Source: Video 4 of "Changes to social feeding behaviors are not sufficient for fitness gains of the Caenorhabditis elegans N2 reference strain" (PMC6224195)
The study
N2 carries laboratory-derived alleles of two genes, npr-1 (a neuropeptide receptor) and glb-5 (a globin), which affect oxygen responses and foraging on food. The authors compare N2 with a near-isogenic strain carrying the ancestral alleles of both genes, and ask which traits account for fitness differences between the strains on agar plates.

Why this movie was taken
It is one of four movies, covering the two strains at two environmental oxygen levels (10% and 21%, set with a controlled-oxygen chamber). This one shows N2 at 21%, the ambient level. Animals grow on an agar plate with a lawn of E. coli OP50 as food. Single greyscale view, no fluorescent marker, no printed clock or scale bar. The movie covers a single generation of growth, about 3 days; the frame interval is not stated, and many frames in the file are duplicates.

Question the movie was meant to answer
How do N2 animals behave and distribute themselves on and around the bacterial lawn during one generation at 21% oxygen?

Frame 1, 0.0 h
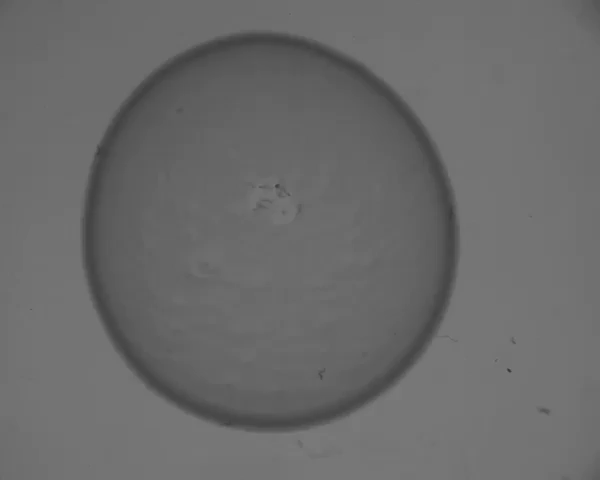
The system is a closed feeding world: a lawn of *E. coli* OP50, and a few N2 worms placed on it whose offspring will hatch, eat bacteria by pharyngeal pumping and pass through four larval stages to adulthood in about three days. The bacteria also respire, and earlier work puts oxygen at the thick lawn edge near 10%, against about 21% elsewhere [PMC3937155]. Here that edge is probably the dense rim, which blocks more light than the interior.

Worms sense oxygen through URX, AQR and PQR neurons, whose soluble guanylate cyclases respond to rising oxygen; GLB-5 tunes that response. URX connects to the RMG hub neuron, whose output NPR-1 restrains [PMC4440410]. In other studies, ancestral-allele animals at 21% oxygen move fast, gather at the border and clump, whereas N2's more active NPR-1 leaves them slower and dispersed on food. The movie tests how N2 uses this lawn at ambient oxygen as the animals grow and deplete it.

For now the food is almost untouched: the lawn is continuous, with an intact rim and a small disturbed patch near its centre, probably a scar from depositing bacteria or animals. One slender worm lies near the lower border, and small dark bodies against the left and right rim could be others. No clumps or widespread tracks are evident.

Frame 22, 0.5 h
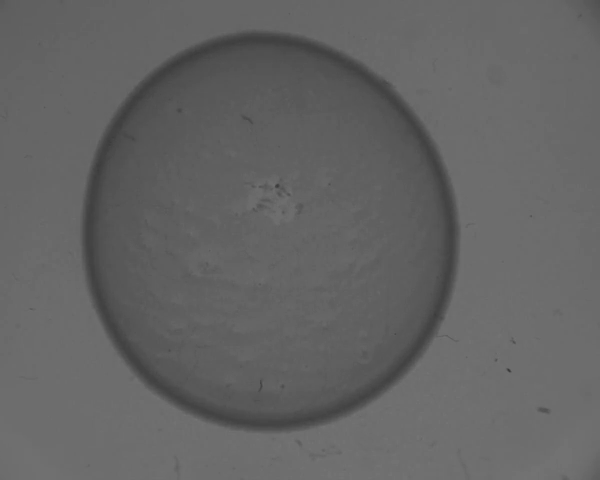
A few founder worms are already roaming the lawn and foraging on bacteria. Three or four slender curved bodies turn up at new places and in new postures: one or more near the lower border, others in the upper lawn, and one beside the left rim. Each already measures roughly two thirds as long as the young larvae of any hatch would need to grow to reach, so they are not newly hatched; late larvae or young adults fit better. A round speck in the upper lawn and marks outside stay put, as debris would, and so do the dark forms in the central patch, which fits surface damage.

The visible worms are separate, with no clump. That fits N2's strong NPR-1 signalling restraining RMG, but so few animals cannot test it. Some lie near the rim, where low oxygen or thick food could attract them, though they may simply be passing. Several minutes separate the views, so neither speed nor individual paths can be read.

The lawn's outline and dense rim are unchanged: grazing by so few animals is still negligible.

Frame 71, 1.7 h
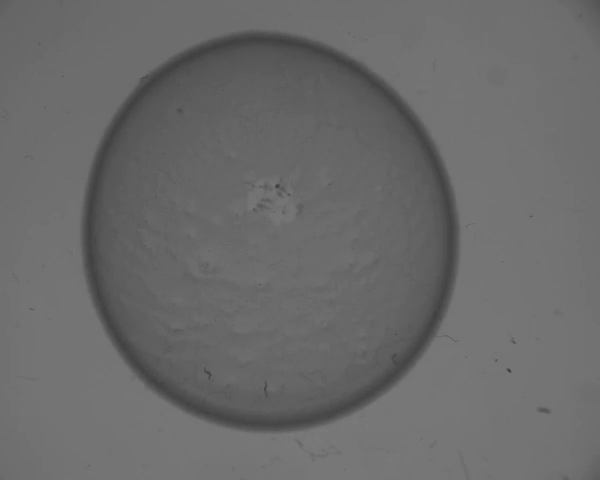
The few founders keep exploring the whole lawn rather than settling. At successive views about twelve minutes apart, they turn up in the upper lawn, around the central patch, along both side margins and now in the lower lawn. One or more bodies lay on the left rim at 1.3 h, but animals have moved on by the end of the interval, so the rim is visited without holding them there. No lasting clump forms. This fits NPR-1 restraining RMG-driven aggregation, though a handful of worms would rarely meet anyway, and displacement between views cannot give speed.

Each body spans only about one twenty-fifth of the lawn's width. Without a scale bar that could mean late larvae or young adults placed as founders, and only later growth, or its absence, can tell these apart. The central patch would then probably be a transfer scar.

Faint marks across the lawn may be crawling tracks. Its outline and dense rim persist, so grazing has not visibly depleted the food.

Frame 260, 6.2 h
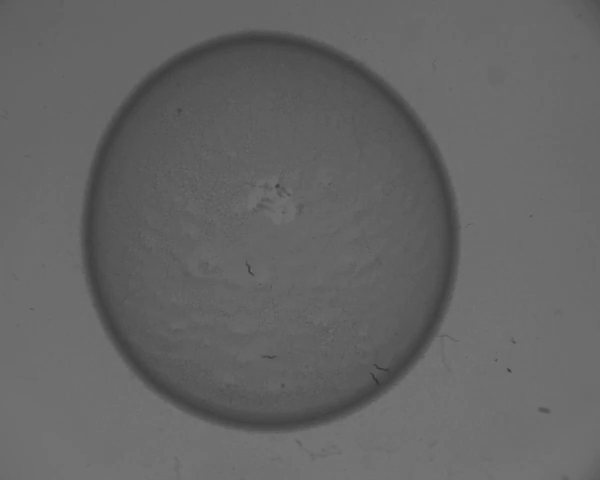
The founders are feeding and the lawn surface is being reworked beneath them. About four worms are visible at most, and they are only slightly longer than at the start, by roughly a tenth, which is what late larvae or young adults still filling out would do. They may soon lay eggs, but none is resolved. From about 3 h a fine speckle builds across the lawn, first left of the central patch and then in the lower half. It strengthens steadily and partly follows thin lines, so worm tracks and growing bacteria explain it better than eggs.

The worms still range widely: they gather loosely in the lower left at 2.5 h, then appear elsewhere. One is on bare agar beyond the left rim at 3.9 h, so N2's preference for food does not strictly confine it. By 6.2 h two lie close together inside the lower-right margin, too brief and small a meeting to count as aggregation.

The lawn's outline and rim persist. The slight overall darkening includes the bare agar, so it cannot be read as bacterial growth.

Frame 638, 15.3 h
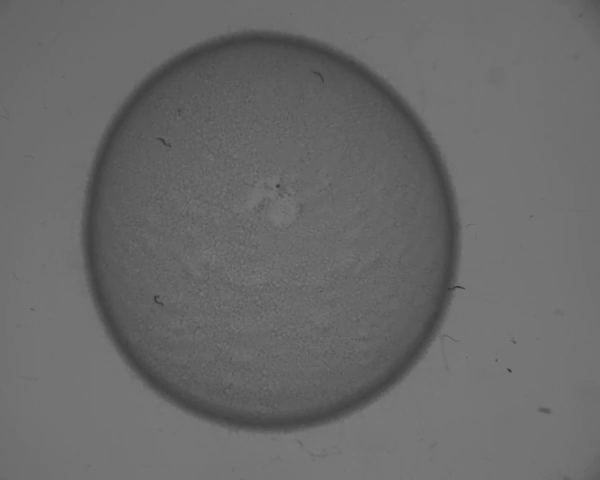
The four founders keep growing while they roam, so they probably began as late larvae or young adults and are maturing on this food. Their bodies lengthen by about a fifth over these 9 h, and the same rise shows for those seen against clear agar, so better contrast cannot explain it. If they are only now reaching reproductive size, their first eggs may be few and recent, which would explain why no larvae are resolved yet.

The worms loosely share the left side at 7.7 and 13.8 h but stay separate and are scattered again by the next view, as expected of N2 but with too few animals to test aggregation. Single worms appear beyond the rim at about 7.7, 8.4, 9.3 and 14.1 h and another straddles the right rim at 15.3 h. These are brief excursions, since most or all are on the lawn in between.

The speckle now forms a fine, net-like grain over most of the lawn, while the old ridges and central scar soften. It is too uniform for eggs alone; bacterial growth and crossing tracks probably make most of it. The rim persists, so food is still ample.

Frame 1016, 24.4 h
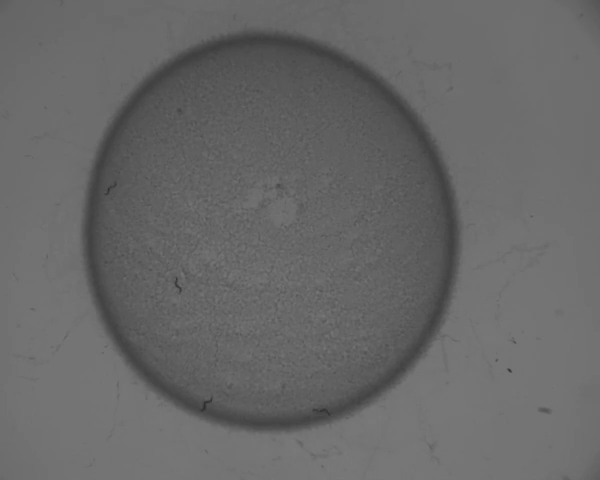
The same four founders, now close to full adult size, remain the only resolved animals and are still feeding and roaming on the lawn. Most views show all four on it or at its rim, but single worms are out on the agar at about 17.0, 20.6 and 22.5 h, so short exits continue. Two lie side by side in the lower left at 19.9 h, and two are near the centre at 21.4 h, but none stay clumped. Three are at or near the margin at 24.4 h, a single view that does not show border preference.

The main change is on the bare agar, where thin, branching lines radiate from the rim from about 17 h and strengthen by 24.4 h. Worms carry live bacteria on their cuticle and in their faeces, and these lines stay exactly in place and darken with time, so they are probably crawling tracks made visible as deposited *E. coli* grow. Founders were out there hours earlier, which fits a growth delay. The lawn's outer edge also becomes finely fringed, consistent with the same spread.

No larvae are resolved. Because the founders were still growing over the first half-day, the first eggs may have been laid late enough that hatchlings are too few or too small to see. The rim persists, so grazing has not visibly depleted the food.

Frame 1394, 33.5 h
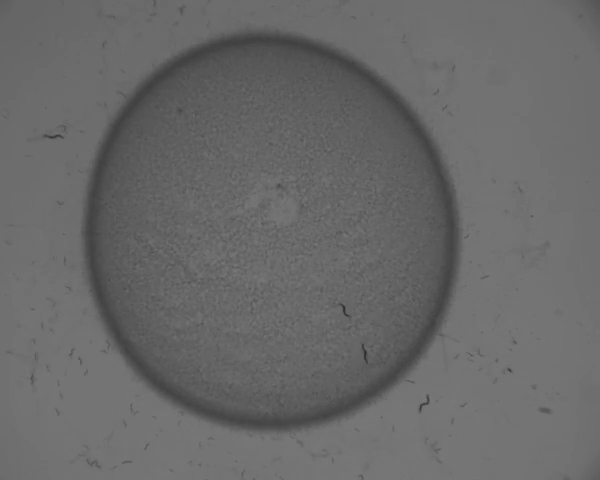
The next generation has probably become visible. From about 27–29 h, short curved bodies, roughly a third of adult length, accumulate on the bare agar, and by 33.5 h dozens surround the lawn, most densely below it and to its lower left. Many change place between views, so they are moving animals, best read as larvae from the founders' eggs. They differ from the older branching lines, which stay fixed as bacterial tracks would. The larvae may have dispersed from the food or hatched from eggs laid off it. Others inside the lawn could be hidden by its grain, so this is not evidence that they avoid it.

The four adults, now about a third to a half longer than at the start, leave more often: three are outside at 28.9 h and two at 33.5 h, but others return or stay. In another study a pheromone cue from N2 larvae on the food raised adult leaving without food depletion [PMC5579267]; here the link is only a guess. No clump forms, and the rim persists, so food shortage is unlikely to drive the exits.

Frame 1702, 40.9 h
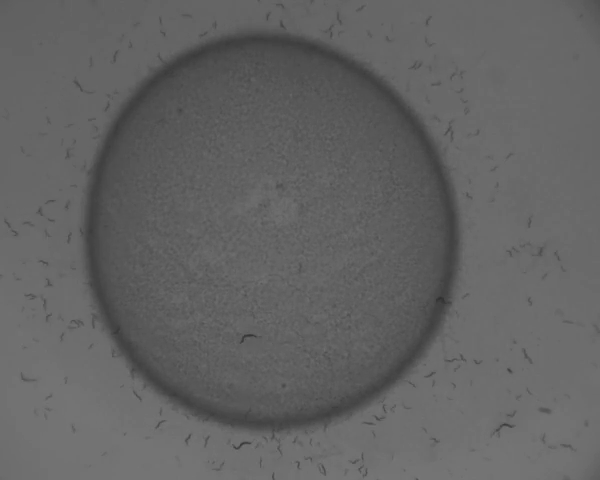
The larvae are growing and spreading into a nearly complete ring around the lawn. Earlier they were concentrated below it and to its lower left; by 40.9 h well over a hundred also line the top and right. Many have lengthened from about a third to nearly half of adult length, so they must be eating, either on unseen lawn visits or from bacteria that worms have carried onto the agar. Around the old smudge right of the lawn, several larvae gather loosely from 37 h on; it may be such a food patch.

Few larvae appear inside the lawn, although adults there are obvious. As larvae become more visible, my hidden-larvae explanation weakens, but small animals buried in thick bacteria could still be missed.

All four adults are off the lawn at 39.7 h, yet by 40.9 h one is back on it and another at the right rim, so they are commuting rather than abandoning food. Larvae touch in small groups but form no lasting clump, consistent with N2's strong NPR-1 signalling. The rim still shows no obvious depletion.

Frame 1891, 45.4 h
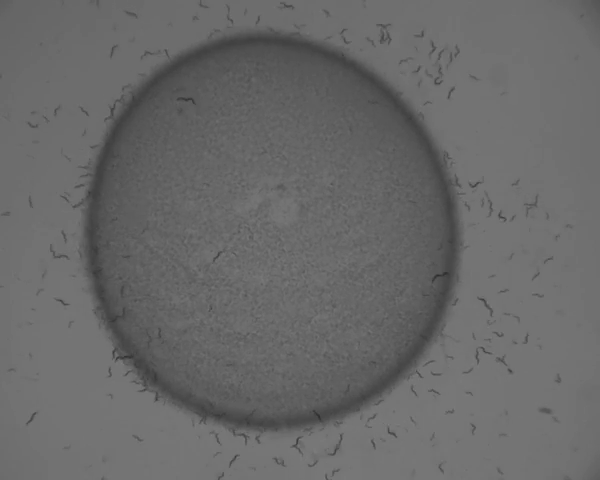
The growing larvae are starting to join the adults at the lawn. From about 43 h they gather along its left and lower-left edge, and by 45.4 h bodies overlap the rim there and several slender animals lie just inside, while the agar farther out to the lower left has thinned. That suggests larvae moving in to feed, although dispersal out of view could also thin the agar, and larger larvae would be easier to see in thick bacteria, so some may have been inside earlier.

Many larvae are now about half adult length or slightly more, probably mid to late larval stages, which makes the founders harder to identify. At least two adult-sized worms remain on the lawn or rim in nearly every view, which supports commuting.

The edge cluster could reflect food, low oxygen or simply arrival from outside; it is too recent and one-sided to call bordering. Elsewhere larvae form only loose, shifting groups, as expected of N2, and the rim is still intact.

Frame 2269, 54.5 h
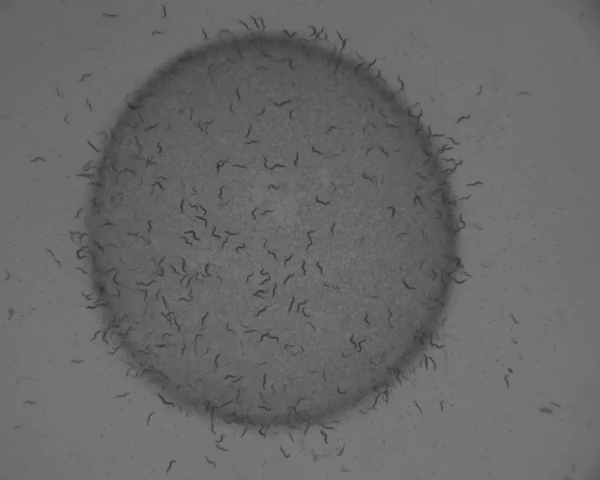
The growing generation is now feeding on the lawn. Animals appear first just inside the lower and lower-left rim, then spread inward, slowly until about 48 h and faster afterward; by 54.5 h well over a hundred occupy the interior. Meanwhile the separate animals visible on the agar fall from about 120 to 40. That supports real entry, but it covers only part of the rise, so other worms were probably buried in thick bacteria or came from out of view. The edge gathering at 45.4 h now looks like an early stage of entry rather than settled bordering.

Many worms are about two-thirds of founder length or more, probably late larvae, and the founders can no longer be picked out. Their larger appetite is probably why the dense rim now looks paler and ragged, having lost about a fifth of its shade, the first visible sign of depletion. From about 50 h fine specks collect on the agar around the lawn; eggs or small bacterial colonies could look like this.

Many animals remain at the rim, but the rest are separate or in loose groups across the interior. With enough worms to meet often, this is the best support yet for N2's strong NPR-1 signalling limiting aggregation at 21% oxygen. Why they entered only now is unclear; larger bodies may push through thick bacteria more easily.

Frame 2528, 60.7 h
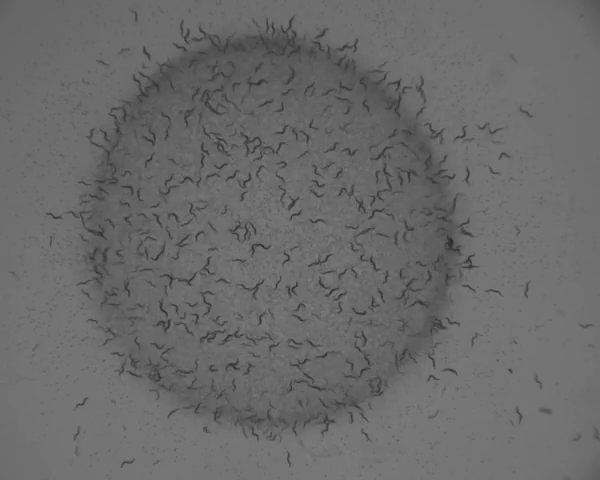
The new generation now feeds across the whole lawn, and grazing is starting to outpace the food. Interior animals rise from well over a hundred to probably several hundred, filling the once sparse upper half by about 58–60 h. Most are now about 70–80% of the founders' full length, as late larvae or young adults would be. The bacteria thin as they spread: the dense rim becomes broader, paler and more broken, losing about half its original shade, and the centre thins at least as much. Worms eating and stirring the lawn would do both.

Too few animals were left on the visible agar at 54.5 h to supply the rise, so many were probably buried in thick bacteria and are now exposed by growth and thinning, though some may have come from the rim or out of view.

Despite frequent contacts, groups such as the one left of centre at 59.7 h loosen by the next view. This strengthens the case that N2's NPR-1 signalling restrains aggregation at 21% oxygen, although only the ancestral strain can show causation.

Fine specks multiply on the agar near the rim. Those that appeared around 50 h hold their places for several hours and are mostly gone by 58 h, as eggs that hatch would be; colonies should persist and grow unless worms ate them. The first layers were probably the founders, with the fastest-growing offspring perhaps joining.

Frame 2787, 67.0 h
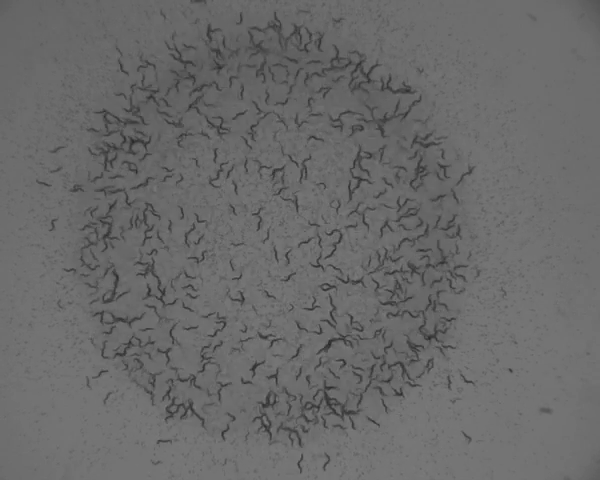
The worms are probably eating down the last thick bacteria, and their distribution now follows that food. The dense rim, already half gone, keeps fading, and by 67.0 h only about a quarter of its shade survives as diffuse patches, while the centre has almost none. Feeding and the stirring of crawling bodies could both erase it. From about 64 h the animals become denser in a broad outer belt, and by 67.0 h their bodies cover nearly three times as much of the belt as of the centre. The belt fills more than the centre empties. Food left near the old rim is the simplest explanation, though locally lower oxygen could add to it.

Most worms are now about three-quarters of the founders' full length, so many are probably young adults with large appetites. The halo of fine specks thickens until about 64 h and then levels off. Most specks vanish within about six to eight hours of appearing while new ones replace them, as expected if young adults keep laying and eggs keep hatching; grazed colonies or food debris remain possible.

The belt brings more bodies into contact, yet small knots and chains do not persist between views an hour apart. Crowding on shrinking food therefore explains the pattern better than active aggregation, and few animals have left for bare agar.

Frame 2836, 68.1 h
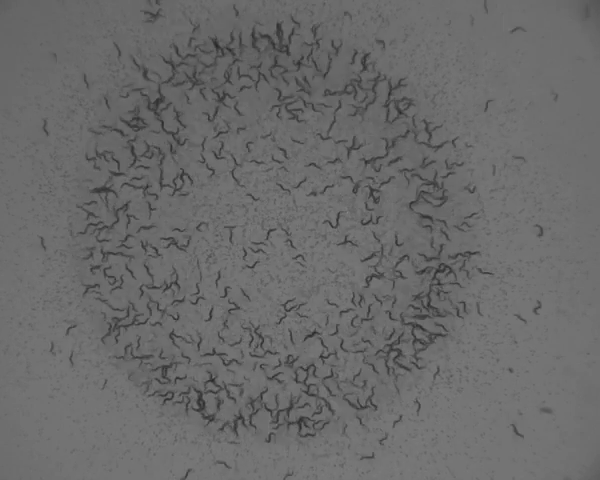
The worms hold their crowded belt on what is probably the last thick food. From 67.0 to 68.1 h their bodies keep covering a little under a third of the outer belt and only about a tenth of the centre, so the belt is no longer filling; the slightly emptier centre near 68.1 h is a small fluctuation. The texture beneath them supports a food explanation: the centre looks grainy and has lost essentially all its bacterial shade, as a grazed surface strewn with eggs or debris would, whereas the belt still keeps roughly a quarter to a third of its own in smoother, darker patches. Worms typically slow and turn more on food, so they could accumulate there without attracting one another; lower oxygen within the belt remains possible.

Crowding recurs in the lower-right belt, but its tangles change shape and membership between views about twelve minutes apart. This strengthens the case for a shared feeding site over stable aggregation, although brief social contacts cannot be excluded.

More adult-sized animals are at times on the bare agar, especially to the right, but their number falls back by 68.1 h, so this looks like exploration rather than the start of food-driven leaving.

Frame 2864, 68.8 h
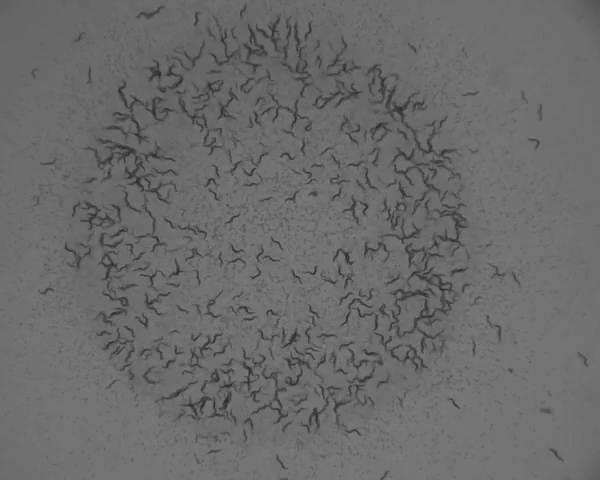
The N2 population is in a dynamic steady state on the dwindling lawn: the crowded outer belt persists while the worms composing it keep rearranging. Between views about ten minutes apart, the sparse centre gains a few animals at 68.3 h and thins slightly again by 68.8 h. These are passing fluctuations, not steady emptying.

The dense tangle in the lower-right belt at 68.3 h loosens into an open network by 68.8 h, while other knots form and dissolve along the bottom. Such turnover fits worms slowing on shared food and bumping into neighbours, with NPR-1 probably limiting any tendency to stay together, though brief social contacts remain possible. At the top, many bodies lie roughly radially across the old rim, perhaps probing the food edge.

Bare-agar animals remain a small, changing minority with no clear increase, so food-driven leaving has not begun. Enough bacteria probably remain in the belt to hold most worms.

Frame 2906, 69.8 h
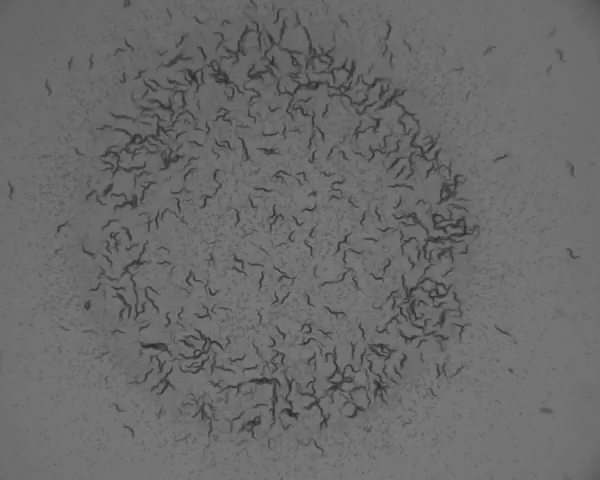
The worms keep turning over within the outer belt, and their crowding becomes momentarily patchier and tighter although the belt holds the same share of bodies overall. Through about 69.3 h the belt is fairly continuous. By 69.8 h denser tangles stand out at the right and lower-right margins, the lower left and the bottom, with sparser stretches between them. Separate worms still cross the centre, and the speckled, apparently grazed surface seems to reach farther outward between them.

The lower-right tangle returns after loosening earlier, and its worms are rearranged each time. A local food pocket explains this most simply, although contact between worms or locally lower oxygen could prolong encounters. Closely stacked bodies make up about 12% of the worm-covered area at 69.8 h, against roughly 6–9% shortly before, but one view cannot show that they will last or that NPR-1's restraint on aggregation is weakening.

The radial alignment at the top is lost within about half an hour, so it was a brief arrangement. A brief rise in worms on the agar at about 69.6 h, mostly to the right, has subsided by the last view, so there is still no mass departure.

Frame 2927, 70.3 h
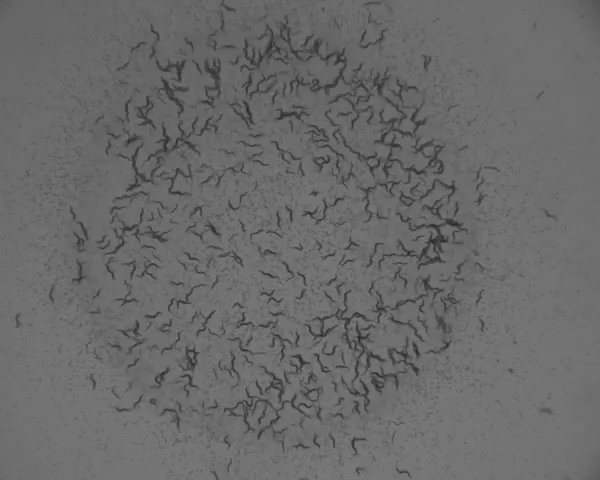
The N2 worms are still redistributing within minutes, and most of their crowding dissolves as fast as it forms. The tangles at the lower left and bottom at 69.8 h are gone or rearranged by 69.9 h. Other bundles form along the bottom by 70.1–70.2 h, and by 70.3 h the worms there form a looser network reaching farther inward. Such patchiness is too short-lived to mark separate pockets of food.

The right margin differs: it stays crowded in every view, though its worms are rearranged and the knot is smaller by 70.3 h, while the left belt is slowly thinning. A lasting store of bacteria, perhaps with lower oxygen, could keep recruiting or slowing passing animals on the right. Elsewhere, brief contacts without lasting clumps remain consistent with strong NPR-1 signalling.

A few worms reach the outer left fringe and the agar above the lawn, probably exploring, but there is still no sustained exodus. The remaining food evidently still holds most animals.

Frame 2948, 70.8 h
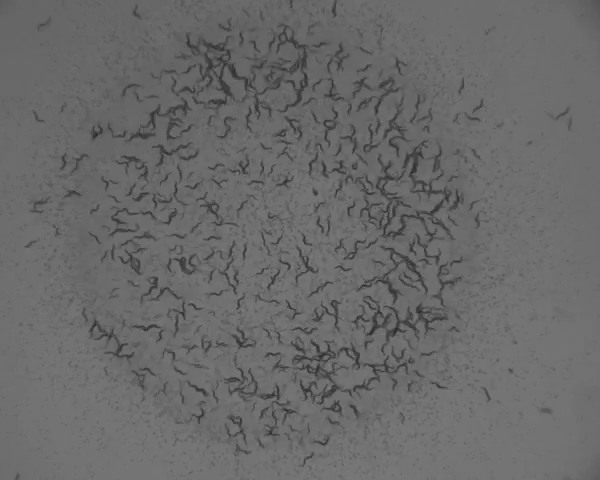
The N2 worms keep reshuffling across the shrinking lawn, and no crowded group holds its shape for even ten minutes or so. The most organised pattern is brief: at 70.7 h, worms along the bottom and lower right line up in chains and open loops around nearly empty patches, but by 70.8 h these have broken into small bundles and single animals. They may have been following the edges of food remnants or tracks left by other worms, although chance contacts at this density could look similar.

The right side stays crowded, but its densest knots shift between the upper and lower right, and by 70.8 h they have spread into a broad network. The single pocket I proposed at the right margin was therefore too specific; a wider zone of remaining bacteria fits better.

Slightly more worms lie beyond the left and upper-right edges, and a short line follows the lower-left rim. This could be early exploratory leaving, but the number is small and fluctuates, so most animals are still held by the lawn.

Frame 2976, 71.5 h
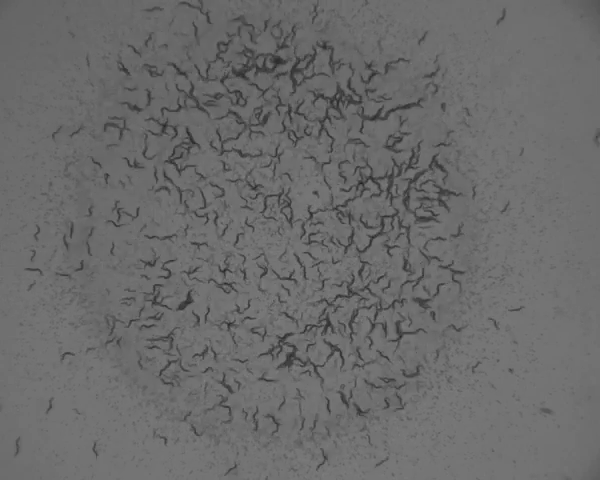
The worms are spreading back through the lawn, so the contrast between crowded belt and sparse centre is weakening. At 70.8–71.0 h the centre is still thinner than its surroundings, but by 71.4–71.5 h separate animals cross most of it, while the left and lower outer belt has thinned. Food in that outer zone may be running low, so worms there slow and turn less and roam farther. The centre also filled briefly at 68.3 h, however, so this could be another fluctuation.

Crowding continues at the top and on the right, with bodies rearranged between views. A small knot recurs just below the centre from 71.2 to 71.5 h, its shape changing each time. A bacterial remnant could keep slowing passing worms there, although brief social contact is possible. Most animals remain separate or loosely touching, consistent with strong NPR-1 signalling.

Several worms occupy the left fringe and lower-left agar, still a small minority, so food scarcity has not yet triggered mass leaving.

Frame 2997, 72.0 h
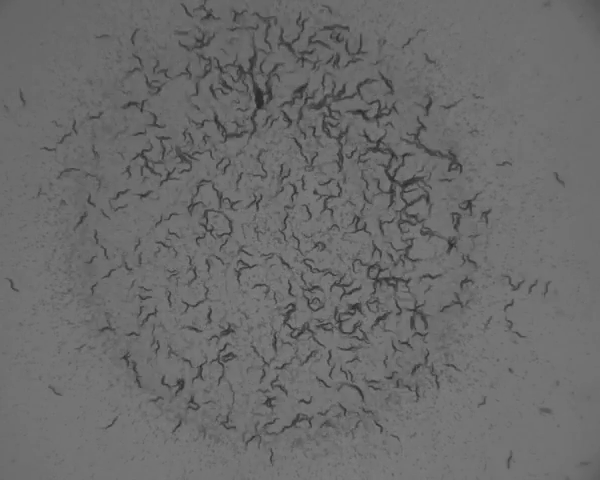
The worms keep spreading through the lawn interior, so the even distribution that began around 71 h is outlasting a single fluctuation. Separate animals cross the centre in every view, although its left side thins briefly at 71.7–71.8 h. The top and right still hold about twice as many worms as the left, but surviving food does not obviously explain it: the shade of bacteria has fallen to a fifth or less of its early value around the whole belt, with no clear difference between sides. As grazing thins the lawn, fewer respiring bacteria should also flatten the oxygen differences across it, perhaps leaving less reason to favour one zone. That is a guess, since oxygen is not measured here.

The knot below the centre is gone by 71.8 h, so the lasting bacterial remnant I proposed there is unlikely. Tight bundles form at the right margin at 71.7 h and in the upper lawn by 71.9 h. The first breaks up within about ten minutes; the second cannot yet be judged. Stacked bodies now make up about 10–14% of the worm-covered area, more than at 68 h, yet no stack keeps its place from view to view. This turnover still fits NPR-1 limiting lasting aggregation.

The left-fringe group disperses while a few worms appear on the right agar: shifting excursions, not an exodus.

